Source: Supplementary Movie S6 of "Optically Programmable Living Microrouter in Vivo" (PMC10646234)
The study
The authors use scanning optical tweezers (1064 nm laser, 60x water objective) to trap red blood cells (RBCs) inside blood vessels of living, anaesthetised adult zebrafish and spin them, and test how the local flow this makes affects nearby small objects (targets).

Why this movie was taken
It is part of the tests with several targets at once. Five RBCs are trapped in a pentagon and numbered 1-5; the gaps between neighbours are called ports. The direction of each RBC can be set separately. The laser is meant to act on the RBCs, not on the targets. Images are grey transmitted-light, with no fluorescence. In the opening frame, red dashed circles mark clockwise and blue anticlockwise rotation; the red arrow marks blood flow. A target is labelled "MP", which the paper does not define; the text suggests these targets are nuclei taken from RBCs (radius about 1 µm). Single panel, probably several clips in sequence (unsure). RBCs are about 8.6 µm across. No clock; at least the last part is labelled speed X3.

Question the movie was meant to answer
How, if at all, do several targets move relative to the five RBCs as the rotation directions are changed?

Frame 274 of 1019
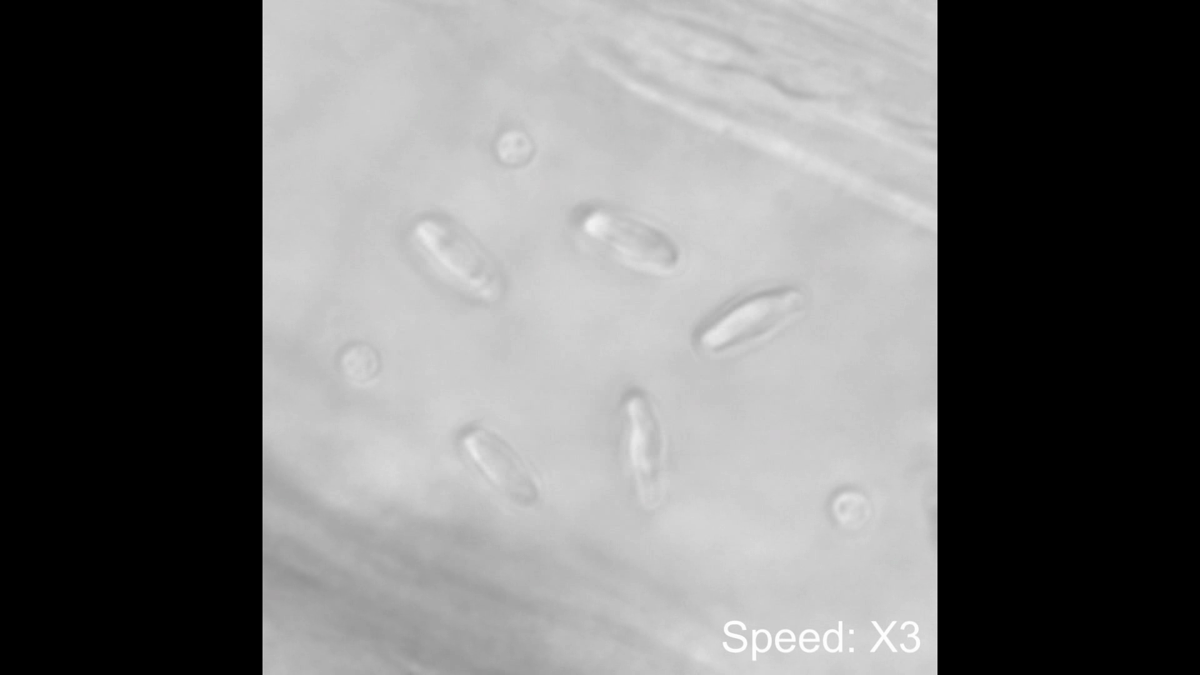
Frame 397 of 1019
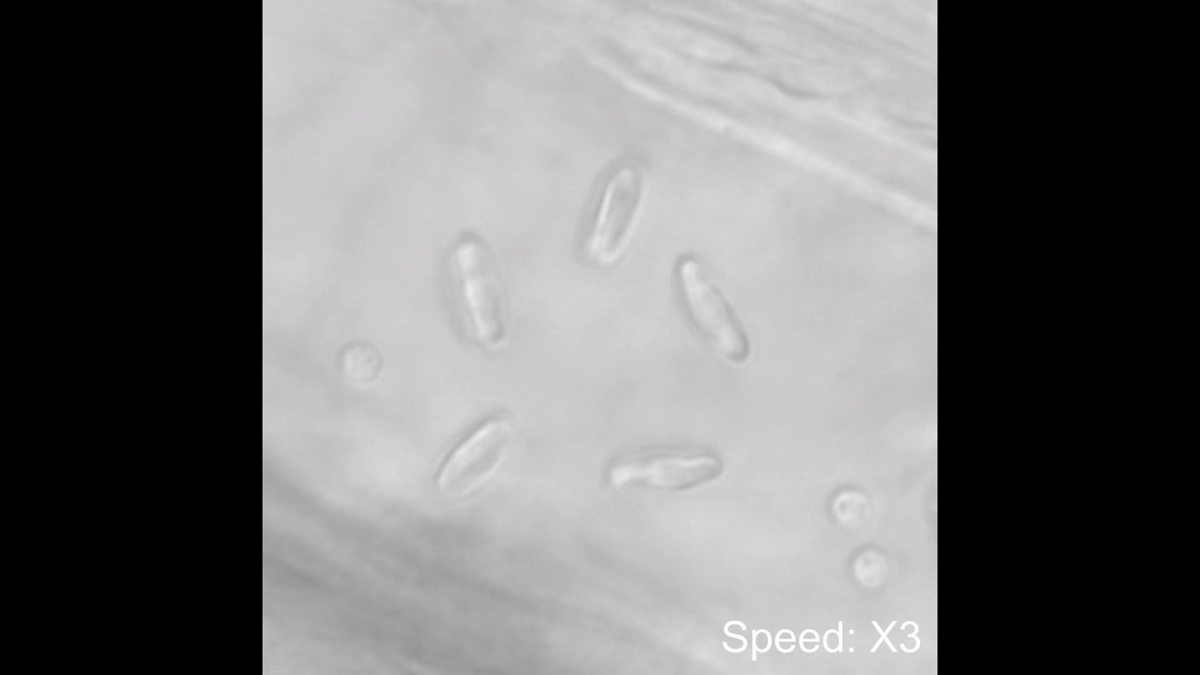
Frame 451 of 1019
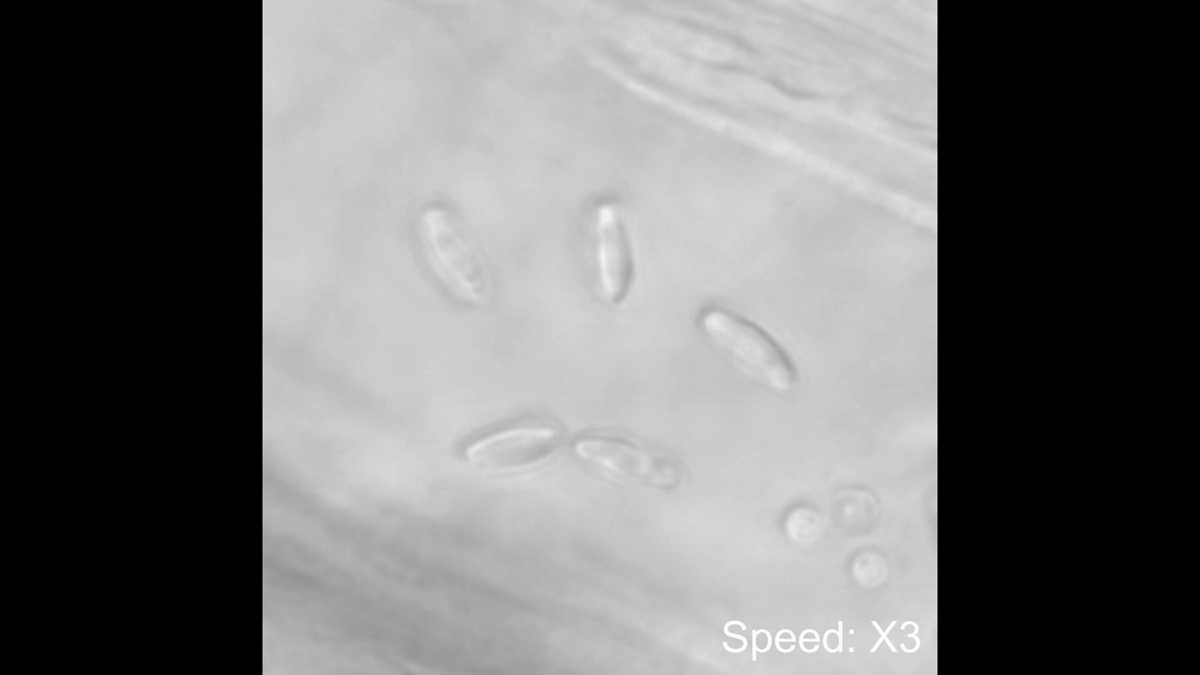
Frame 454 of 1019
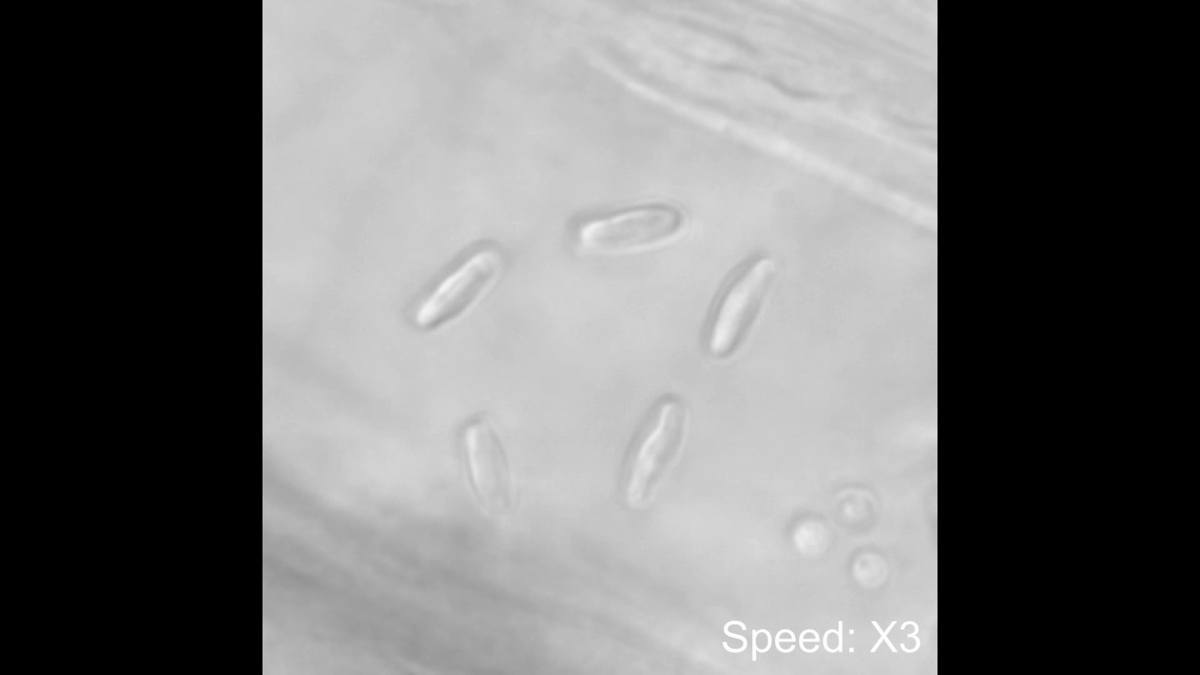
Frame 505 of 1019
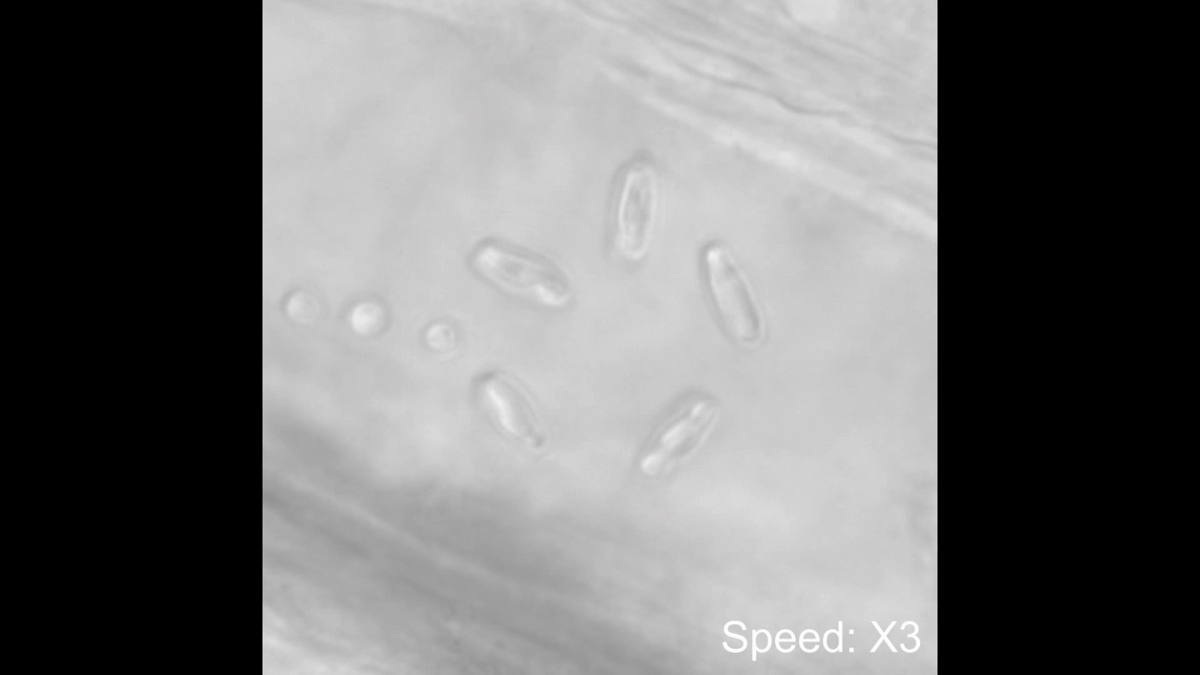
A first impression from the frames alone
Targets appear to be parked, released and caught by additional traps. Seen: waiting and delivered targets stay fixed while cells spin nearby; the second target of the last run remains in place after the rotation pattern changes (922-962) and is inside the ring by 990. One queued target shifts sideways before entering (604-628). A delivered target in the first and in the second run rests at practically the same place although the tissue view has shifted. Most targets that look defocused in the ring return to a focused look where they stop. Established: optical traps pull small particles laterally and axially toward the focus, and multiplexed traps can hold many objects. Inference: the route is probably set by flow, but timing and endpoints are set by traps, which matters because the laser is meant to act only on the red cells.

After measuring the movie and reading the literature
Targets are probably laser-held before and after routing
Small objects that spinning blood cells are said to steer by flow alone sit pinned before (5 of 8) and after (5 of 8) their trips in this movie, probably by extra laser traps, which the paper mentions only for the starting position.

What cannot be tested comes first. The files hold no laser log, no run with light on the red cells only, and no clean free-target control. Whether targets ignore a reversal of cell rotation was tested, but sampling is too coarse to read direction. That a laser is the holding agent after delivery is therefore an inference.

In this movie five red blood cells, spun by a scanning laser in a zebrafish vessel, move cell nuclei between them. Eight nuclei are routed. Five of 8 are seen parked before entry and 5 of 8 stop and stay after exit; the rest are already moving, or still moving, at the clip ends. All 10 parked targets measured jitter by less than 1 px. A free particle would wander 25-30 px in about 22 s (my estimate), so still fluid alone cannot hold them.

The laser is a better candidate than the tissue, but the evidence is mixed. One delivered nucleus in run 1 and one in run 2 rest within 1.5 px of each other, although a wall patch moved 15.6 px. The other pair differs by 18 px, and run 3 could not be compared. Ten of 11 slopes on wall motion exclude full attachment, but two are not zero either (0.46, -0.35), and the wall barely moves. Three measured stops are quick; one other looks gradual, and of two measured starts one is gradual. One queued nucleus shifts in steps. One out-of-focus object moves against the marked flow, speeds up and merges with a parked nucleus, as a trap would cause, but this is a single event.

Other movies agree weakly. S3 shows waiting targets and targets resting inside the ring, but only 2 of 10 tracks are clean. S7 shows queued platelets.

The paper reports the first half: a nucleus was optically trapped and placed outside a port, and platelets were trapped and lined up. Its discussion nevertheless says that only the red cells were irradiated. Fig. 4 leaves waits as gaps and stops as dots. Fig. 3 and the supplementary pictures were not opened. The nearest other paper opened, PMC6418258, holds targets by flow with feedback and no direct light.

I give 0.87 for traps on the measured waiting targets and 0.75 on the delivered ones. What is left as new is small: a likely unreported hold after delivery. The routing itself still looks flow-driven.

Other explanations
(a) Sticking to vessel wall or tissue, about 0.12 for delivered targets. For: long immobility; slopes 0.46 and 0.60 are not clean; 18 px difference between run 1 B and run 2 D1. Against: 10 of 11 slopes differ from 1; one site repeats in the camera frame; waiting targets leave.
(b) Stagnation points or weak flow alone, about 0.08. For: paper simulates stagnation areas inside the ring; some starts and stops are gradual. Against: Brownian motion alone should move targets tens of px.
(c) Video compression or frozen picture, about 0.02. Against: sub-pixel jitter remains and cells turn nearby.
(d) Contact with an already delivered nucleus: may help in the run 2 chain and run 1 B; cannot explain the first target in each run.
(e) Rotor recirculation carrying the dark object: possible, especially its slow early drift; only one event.

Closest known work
Nearest opened: the source PMC10646234, which already reports trapping before routing. Next: PMC6418258 (passages opened): five optically driven rotors in a ring move, and hold by feedback, targets that are not illuminated. Same ring layout and claim; here no feedback was used and the holding looks optical. Not opened, abstracts only: PMC4802177 (tweezers trap cells, nanoparticles, bacteria in zebrafish) and PMC7375249 (RBCs rotated by scanning tweezers as a flow switch). Left as new: only the evidence that delivered targets are also held, which I did not find stated. Four searches are not exhaustive.

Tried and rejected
Wrong start coordinates gave meaningless tracks; redone. FFT registration failed for run 2, replaced. First angle run returned nothing; the second is aliased near 90 degrees per sample, so rotation direction and its timing against release are undecided. Moving trackers in a check are off-centre (about 12 px in run 2, more in run 3) and are used for step timing only. Dark-object positions after 447 are not used. Run 1 to run 3 tissue shift not measurable. S3 tracks mostly too poor to count as tight confinement. My first report omitted the slopes -0.35 and 0.60, the small drifts, the gradual start and the weak S3 scores; they are now included and the claims narrowed.

